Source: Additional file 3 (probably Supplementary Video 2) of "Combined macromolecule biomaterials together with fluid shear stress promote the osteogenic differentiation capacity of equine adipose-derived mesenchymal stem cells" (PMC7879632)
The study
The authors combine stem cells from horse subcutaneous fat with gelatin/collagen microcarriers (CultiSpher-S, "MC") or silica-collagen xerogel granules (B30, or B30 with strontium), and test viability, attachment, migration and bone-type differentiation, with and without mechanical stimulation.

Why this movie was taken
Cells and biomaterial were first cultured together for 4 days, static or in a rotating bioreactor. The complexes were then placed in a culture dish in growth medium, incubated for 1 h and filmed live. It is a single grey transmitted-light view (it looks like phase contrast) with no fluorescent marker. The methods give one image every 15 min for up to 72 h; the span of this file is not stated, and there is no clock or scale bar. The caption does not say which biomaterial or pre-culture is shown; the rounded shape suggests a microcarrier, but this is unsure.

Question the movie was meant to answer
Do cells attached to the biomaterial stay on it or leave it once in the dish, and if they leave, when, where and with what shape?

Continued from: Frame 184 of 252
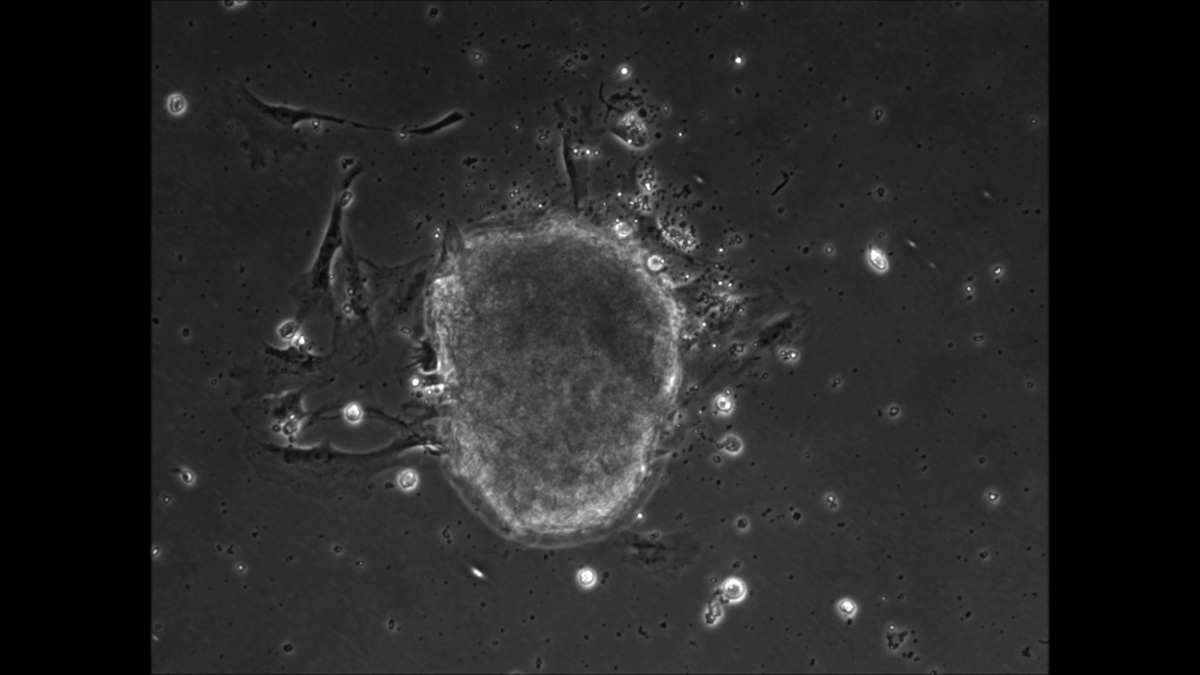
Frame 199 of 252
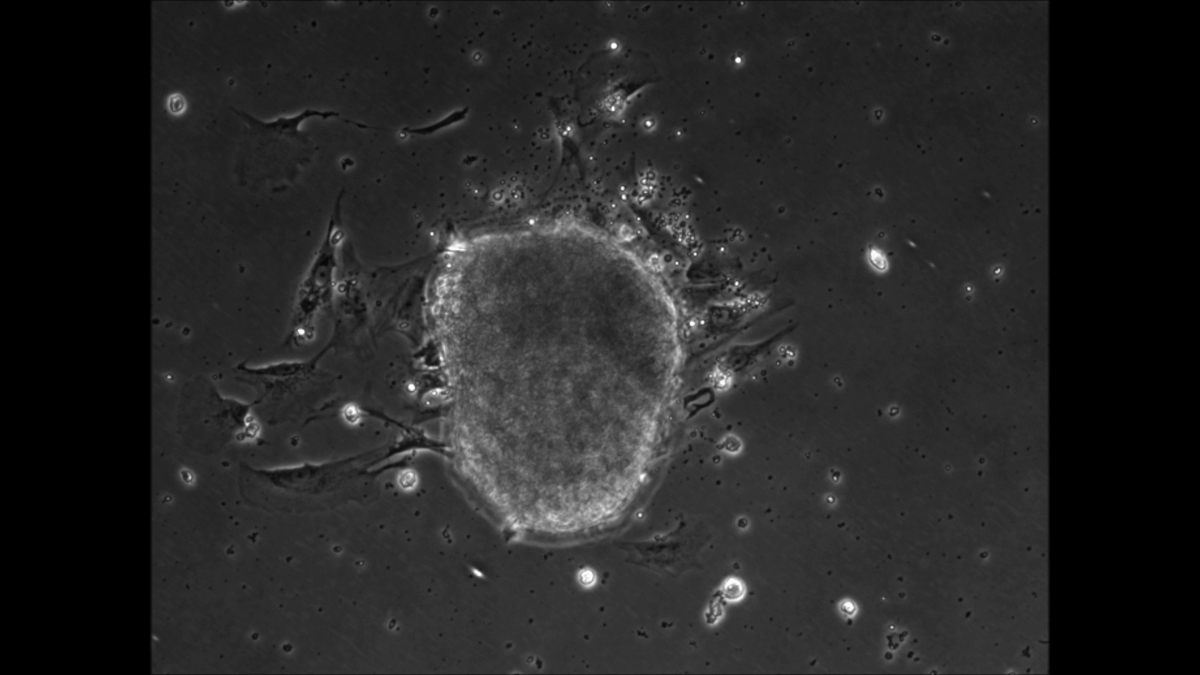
Release at the upper edge has again been slow, then abrupt. The first spindle there kept its foot on the rim for about another hour, then between the last two images drew up into a short, forked body clear of the carrier, with at most faint strands behind. The second migrant, beyond it, now carries the granular body it closed around, behind a broad lamella and a pointed arm.

Toward the clump's flank, dark cell bodies have pushed from the rim into the debris and spindles extend beyond, so export there has resumed. A bright surface cell briefly appeared doubled, then dimmed; division or a bulging neighbour is possible.

The carrier's rim has sharpened into bright corners at the upper shoulder and lower pole, probably where actomyosin tension concentrates at anchors.

At the waist, the cell carrying the refractile pair moved outward behind a fan-shaped lamella, while the lowest cell broadened its own, still tethered. The spindle cell's round cargo passed to the follower's near end. The first migrant's body curved and its strand nearly vanished, leaving the tail fragment in place; that tail is probably breaking off.

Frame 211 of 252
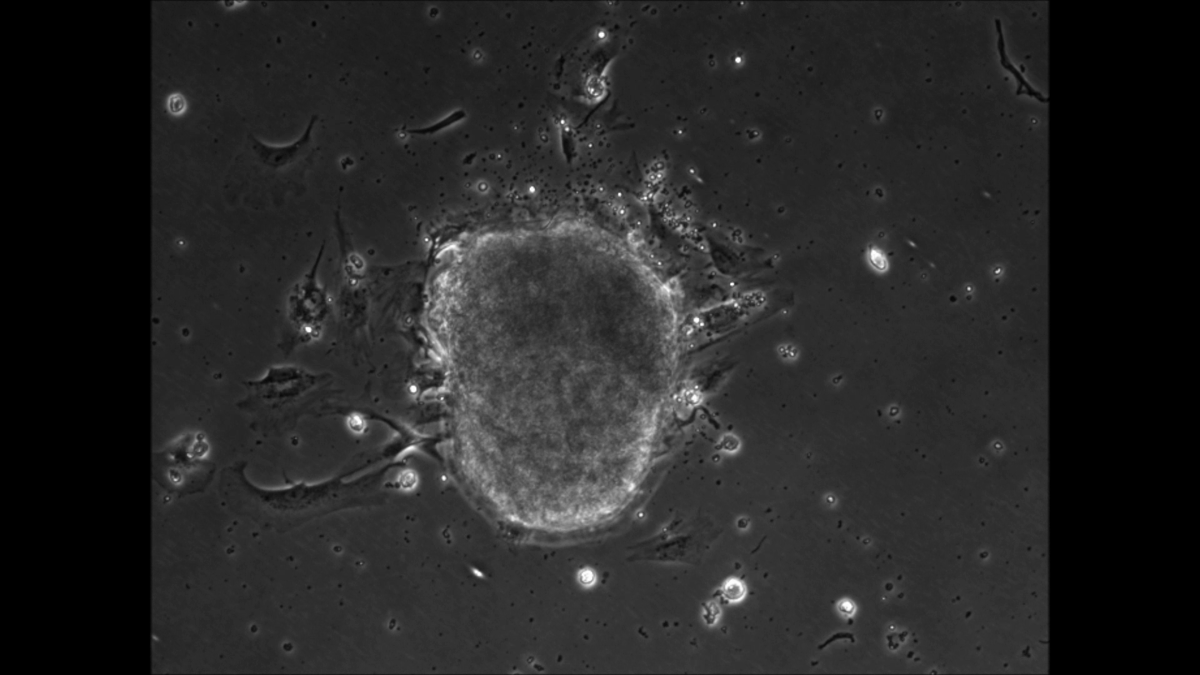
Cells are now letting go of old anchors more than claiming new ground. The first migrant drew its body into a compact crescent early, and over the hour its strand thinned away, so it is free again. The dark rod left at the strand's far end is its own severed rear: it lies where the cell's trailing arm lay and joined the body while the strand was drawn out. Breakage has thus settled what rear release had not; in other migrating cells, retraction fibres also break and leave material on the substrate (PMC5674152).

At the upper shoulder, the carrier's bright corner vanished within one 15 min step as a dark body showed beside it, and the lower-pole corner softened too. Probably surface cells released their pull there. Beyond the lower pole, the thin, spread cell has drawn clear of the rim.

Beyond the upper edge, the forked cell retracted its rear arms while the granular cell further out moved on. Near the waist, the follower shortened from a taut spindle, and the cell carrying the refractile pair crept outward and compacted. The lowest cell sharpened into a crescent, still tethered. Toward the debris, one cell advanced while another spindle shortened toward the rim, so movement is not always outward. The new threads are probably drifting fibres.

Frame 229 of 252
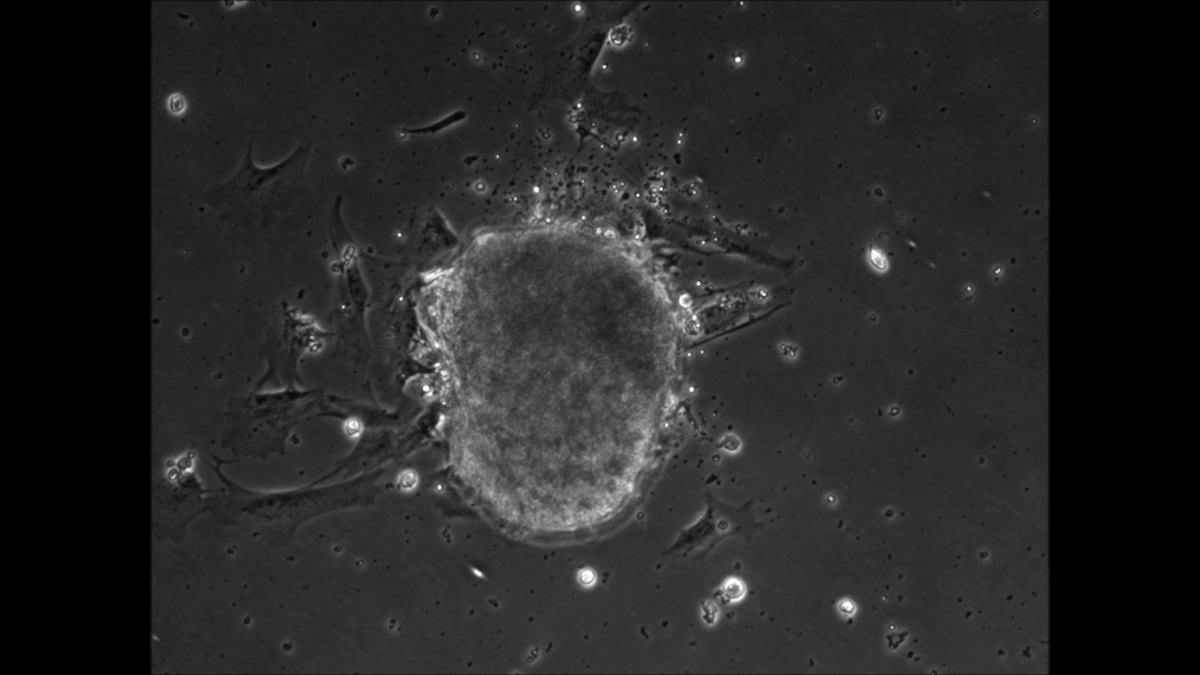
The upper shoulder is exporting another cell, and the rim is pulled and then yields. The bright corner returned within 15 min, so its loss was a pause rather than lasting release. It held for about 45 min, then shifted toward the waist within one 15 min step as a dark, triangular body spread beyond the old corner, probably because surface cells traded one anchor for another.

Beyond the lower pole, the thin, spread cell gathered late into a compact, branched body, which fits contraction and repolarisation. The lowest cell's crossing strands gave way about midway within some 30 min; a broader dark band still reaches the rim, so I cannot say it is free. On the rim between waist and lower pole, a new dark fan spread late onto the plastic. The waist cells have spread and now nearly touch.

The first migrant reopened a broad lamella with little travel, and the outermost granular cell moved farther out. On the clump's flank, one cell stretched into a long spindle while another withdrew to the rim. A small refractile body slid steadily along that rim, probably carried by a moving surface cell.

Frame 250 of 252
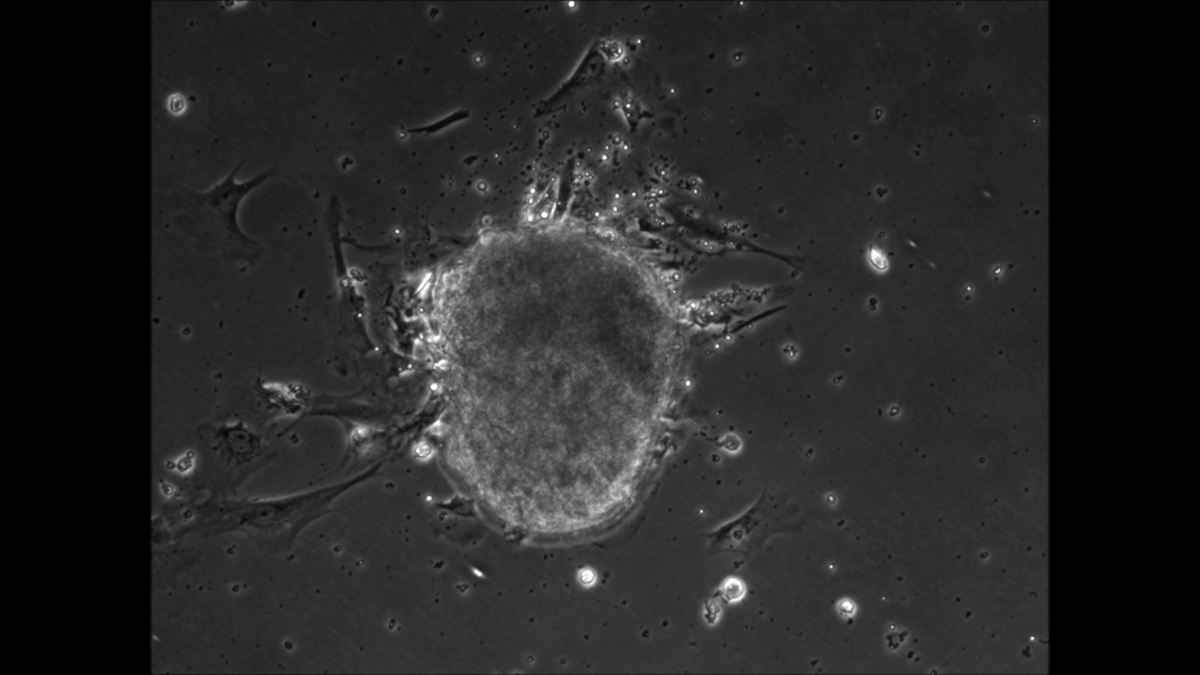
The carrier is still exporting cells as the movie nears its end. On the waist rim, the bright arc bowed out at first, then split into slanting strands about midway over these 1.75 h. The rim then drew inward, leaving dark, elongated bodies outside it. Probably a layer of contractile surface cells peeled away and the core recoiled as their anchors yielded. At the upper edge, bright strands grew from early on and a dark spindle stood out among them in the second half, so that exit has reopened. Between waist and lower pole, the new fan widened and a dark body gathered outside the rim behind it, opening a further exit. The shoulder body flattened and sent a long process to the elongated granular waist cell.

Among the free cells, the first migrant flattened, then re-formed a crescent and moved outward, while the lower-pole cell stretched and advanced. The outermost granular cell became a taut spindle. The follower and the spindle cell rounded around the same time, then re-spread, consistent with shape cycling; no daughters are clear. The lowest cell now tapers toward the rim, but its release remains uncertain.

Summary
Horse mesenchymal stem cells treat the carrier as both home and launch site. They extend lamellae onto the plastic, form new adhesions, pull against their anchors and eventually free the rear; integrins and actomyosin are the likely machinery but are not labelled here. Each image is shown three times, so the 252 frames hold 84 images, or about 21 h at 15 min per image. At the start, no clearly spread cell lay on the dish. The first cell left from the upper edge by about 2.5 h (frame 31). Cells were crossing at the waist by 3–4 h and left in succession from about 4.5 h. A small colony had formed there by 11 h. The upper edge became a second steady exit at about 15 h, and the flank that carried the clump exported spindles by about 16.5 h. The cell at the lower pole drew clear at about 17 h. Free cells cycled between broad lamellae, crescents and spindles, with frequent turns and pauses. Meanwhile the carrier's rim was pulled into corners and recoiled. Cells were still emerging near the end.

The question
Some cells leave the biomaterial, and the movie shows this clearly. Frame 1 has no spread cells outside; frames 31 and 67 show the first migrant free, and frames 136, 199 and 250 show growing outgrowth. Departure begins within about 2.5 h and continues to the end, mainly from the waist, the upper edge and the clump's flank, with less at the lower pole. Cells cross as fans or taut arcs, then become crescents, spindles or branched forms. The answer is partial for how many stay: the opaque core hides its cells, several remained tethered, and one complex cannot give a leaving fraction or identify the material.

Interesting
First, crossing usually took one to three hours, but the final release of five cells fell between two successive images, so within 15 min (frames 30–31, 70–73, 106–109, 181–184, 196–199). Rear detachment may therefore limit export. It can also fail: the first migrant drew its anchored tail into a strand that broke, leaving a rod of its own rear on the plastic. I am confident of the timing and the severed tail, less of the mechanism; low-dose blebbistatin or ROCK inhibition, with labelled focal adhesions, would test it.

Second, the complex lost its waist and became a smoother ovoid (frames 1, 166, 250), while its rim formed transient corners. Cells may be compacting a soft carrier or drawing two together. The shape change is clear, but rotation or settling could contribute. Cell-free carriers, contractility inhibitors and three-dimensional imaging would separate these.

Third, migrants collect round refractile bodies that had lain still, carry them, drop them and pass them on: one body went from the first waist cell to the plastic and then to the spindle cell (frames 49–115), another body passed from the spindle cell to the follower (187–193), and an upper-edge migrant closed around a third (181–184). Fibroblasts can engulf dead cells (PMC5712531), so clearance of dead neighbours is likely, though sticking to the surface would look the same. The pick-up and carrying are clear; whether the bodies are inside the cells, and what they are, is not. Viability and membrane dyes plus a fluorescently tagged carrier would tell. A bright sphere by the lowest cell persisted from frame 154 to the end, about 8 h, which is too long for ordinary mitotic rounding; no division was seen clearly.

